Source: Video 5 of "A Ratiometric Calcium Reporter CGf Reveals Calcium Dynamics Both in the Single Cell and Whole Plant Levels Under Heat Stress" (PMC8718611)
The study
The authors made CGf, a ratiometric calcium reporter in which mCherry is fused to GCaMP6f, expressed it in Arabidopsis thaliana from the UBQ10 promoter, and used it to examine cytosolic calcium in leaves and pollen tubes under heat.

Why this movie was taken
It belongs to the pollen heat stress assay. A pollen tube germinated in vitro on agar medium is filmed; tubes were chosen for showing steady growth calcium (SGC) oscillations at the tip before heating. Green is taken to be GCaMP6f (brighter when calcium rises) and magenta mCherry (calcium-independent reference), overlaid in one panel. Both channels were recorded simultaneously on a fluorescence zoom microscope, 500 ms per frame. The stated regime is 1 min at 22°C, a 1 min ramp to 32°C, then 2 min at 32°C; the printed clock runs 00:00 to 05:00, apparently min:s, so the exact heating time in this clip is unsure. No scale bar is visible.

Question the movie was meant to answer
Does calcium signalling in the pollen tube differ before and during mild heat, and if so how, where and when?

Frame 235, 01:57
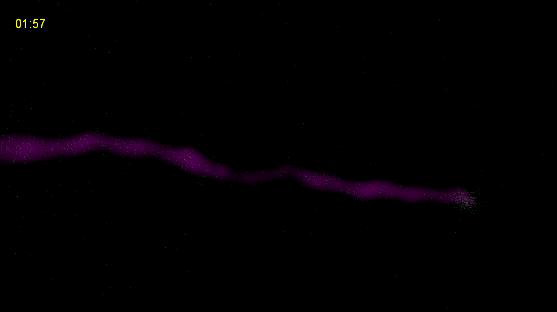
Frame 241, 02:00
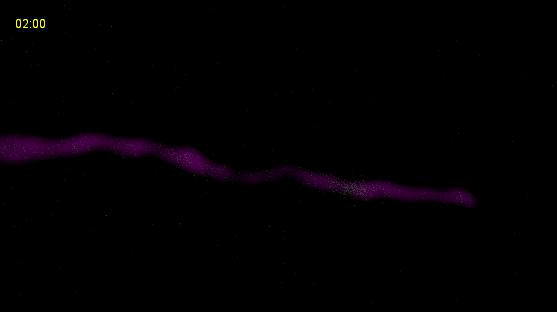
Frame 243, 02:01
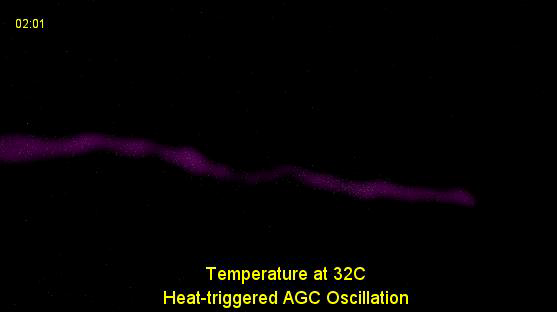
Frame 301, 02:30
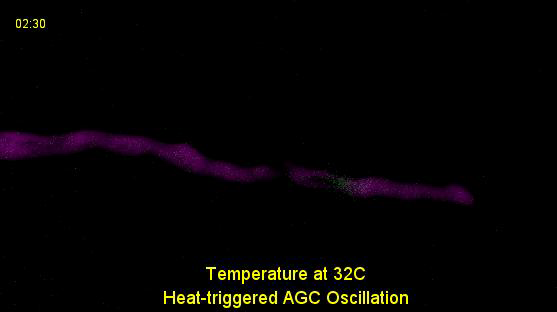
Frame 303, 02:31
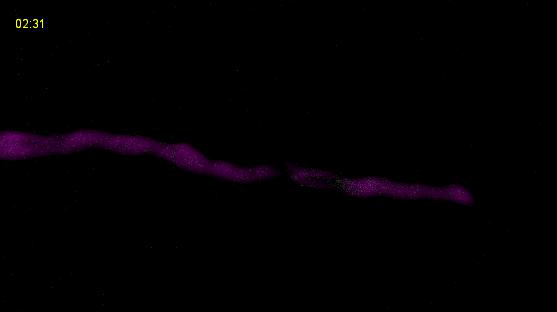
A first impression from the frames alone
Tip and shank calcium rises take turns after arrest, with quiet cytoplasm between them. Seen: most clear shank rises (02:00, 02:11, 02:29, 03:07, 03:48, 04:03-04:08, 04:35) fall while the apex is at or near shank level, and some begin as the apex wanes. The shank is mostly quiet during the long tip plateaus. No wave crosses the stretch between them. Before and early in heating the relation was loose, with joint highs at 01:14, 01:25 and 01:38. Inference: a fast shared variable such as membrane potential, proton or anion flux, or a shared limiting resource could couple distant sites without calcium diffusion. The alternation seems to emerge once the tip becomes bursty, which could be a real gain in coupling or only a consequence of more tip-off time.

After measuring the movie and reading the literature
Pollen tube stalk flashes avoid tip calcium peaks
In two of four pollen tubes examined, brief calcium flashes in the stalk tended to happen while calcium at the tip was low, both during growth and after growth stopped, although the paper describes the two as not synchronised.

The tests that would settle this, many tubes and voltage recording or local stimulation, cannot be run on these movies, and two of the four tubes I could measure do not show the effect in their full traces.

A pollen tube keeps a calcium signal at its tip and shows brief local flashes, or flickers, in the stalk behind. The first reader saw the two taking turns after heat arrests growth. In this movie that is largely right: 10 of 11 detected stalk episodes after arrest peak while the tip is quiet, though the tip is active in 53% of frames. Sliding one trace past the other gives tip values this low about 1% of the time; another peak finder gives 9 of 11, P=0.016. Overlaps remain at 04:03-04:05, 04:38 and 04:58, and the whole-trace correlation is weak.

Two parts of the reading do not hold. The tendency does not clearly emerge on arrest: a dip is there before it (P=0.017), and the largest flicker coincides with the first deep collapse of the tip. That earlier effect is less consistent: six of nine peaks still have an active tip, the strongest-event threshold gives P=0.086, and joint highs at 01:14 and 01:25 are real. Nor is it ordered turn-taking, since flicker onsets are not locked to tip bursts. No wave crosses the stretch between, but that stretch is sometimes faintly raised.

Video 3, an unheated tube, shows avoidance for mid-distance flickers in growth (P=0.019-0.034) and arrest (P=0.014-0.053, five or six events), none for distant ones, and none when all distances are pooled in growth. I chose that split after looking. Video 4's growing tube shows at most a trend for its largest flickers, and Video 6 only in a picked window.

Bleaching is strong and mCherry drops 12% at one event, but image rescaling is excluded by widely varying green maxima.

The paper, the nearest work I opened, says flickers 'did not appear to be synchronized with tip oscillations'. Its Figure 5A has a dim tip in two of three flicker frames and a bright tip in the third; Figures 5C-D plot both traces without comparing them. What is left as new is a statistical avoidance in two of four tubes. I put a real effect at about 50% and chance at about 40%. Cause and direction are untested. A pre-set analysis of the authors' other tubes, by distance, would decide.

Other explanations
1. Chance alignment of independent processes, about 40%. For: the tip is below 0.5 in about half of frames, no phase locking, Video 4 and the whole of Video 6 negative, several thresholds tried. Against: circular-shift P near 0.01-0.02 in two periods of the main movie, and Video 3.
2. Gain of coupling on arrest, about 5%. Against: the dip is already there before arrest and in Video 3's growth phase. For: the pre-arrest effect is less consistent. No direct test of a difference between periods was run.
3. Imaging artefact, about 5%. For: green is black-clipped in the main movie, caption text contaminated the first kymograph (removed), mCherry drops 12% at one event. Against: the green maximum varies from 22 to 212 between frames, so per-frame rescaling is not making a see-saw; most mCherry values are steady; the effect is in a second imaging set-up.
4. A tip-to-shank wave. Against: no slanted track. Not excluded below 1 s.

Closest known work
PMC8718611 (opened), nearest: same data, flickers and tip oscillations described, said not to be synchronised. What is left as new is only the statistical avoidance, in 2 of 4 tubes. PMC5853864 (opened, passages on shank, spikes, arrest): arrested Arabidopsis tubes show tip spikes of period 17.2 s with lowered baseline; no tip-shank avoidance in those passages. PMC7529407 (opened): tip and nuclear calcium; a tip rise spreads down the shank before H2O2-induced rupture, a different relation and setting. PMC2950844 (opened by keyword; only reference hits; abstract read): two-compartment tip/shank ion model, alternation not found. PMC5694544 (opened by keyword; nothing relevant). PMC7224221 (abstract only): tip-to-shank proton gradients. Keinath 2015 and Diao 2018, cited for flickers, not opened.

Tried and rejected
First kymograph with caption text discarded. Onset/offset locking in main and Video 3: none. A strength test did not appear in a check and was rerun in a check. Near-tip bands of Video 3 (80-180 px) set aside because the tip gradient reaches them; they were positive in growth. Far shank of Video 3, Video 4 at ordinary thresholds and whole Video 6: negative. P values are uncorrected. Not possible here: more tubes, voltage recording, local stimulation. Not run: a direct test of before versus after arrest, and a correction for focus beyond the mCherry ratio.

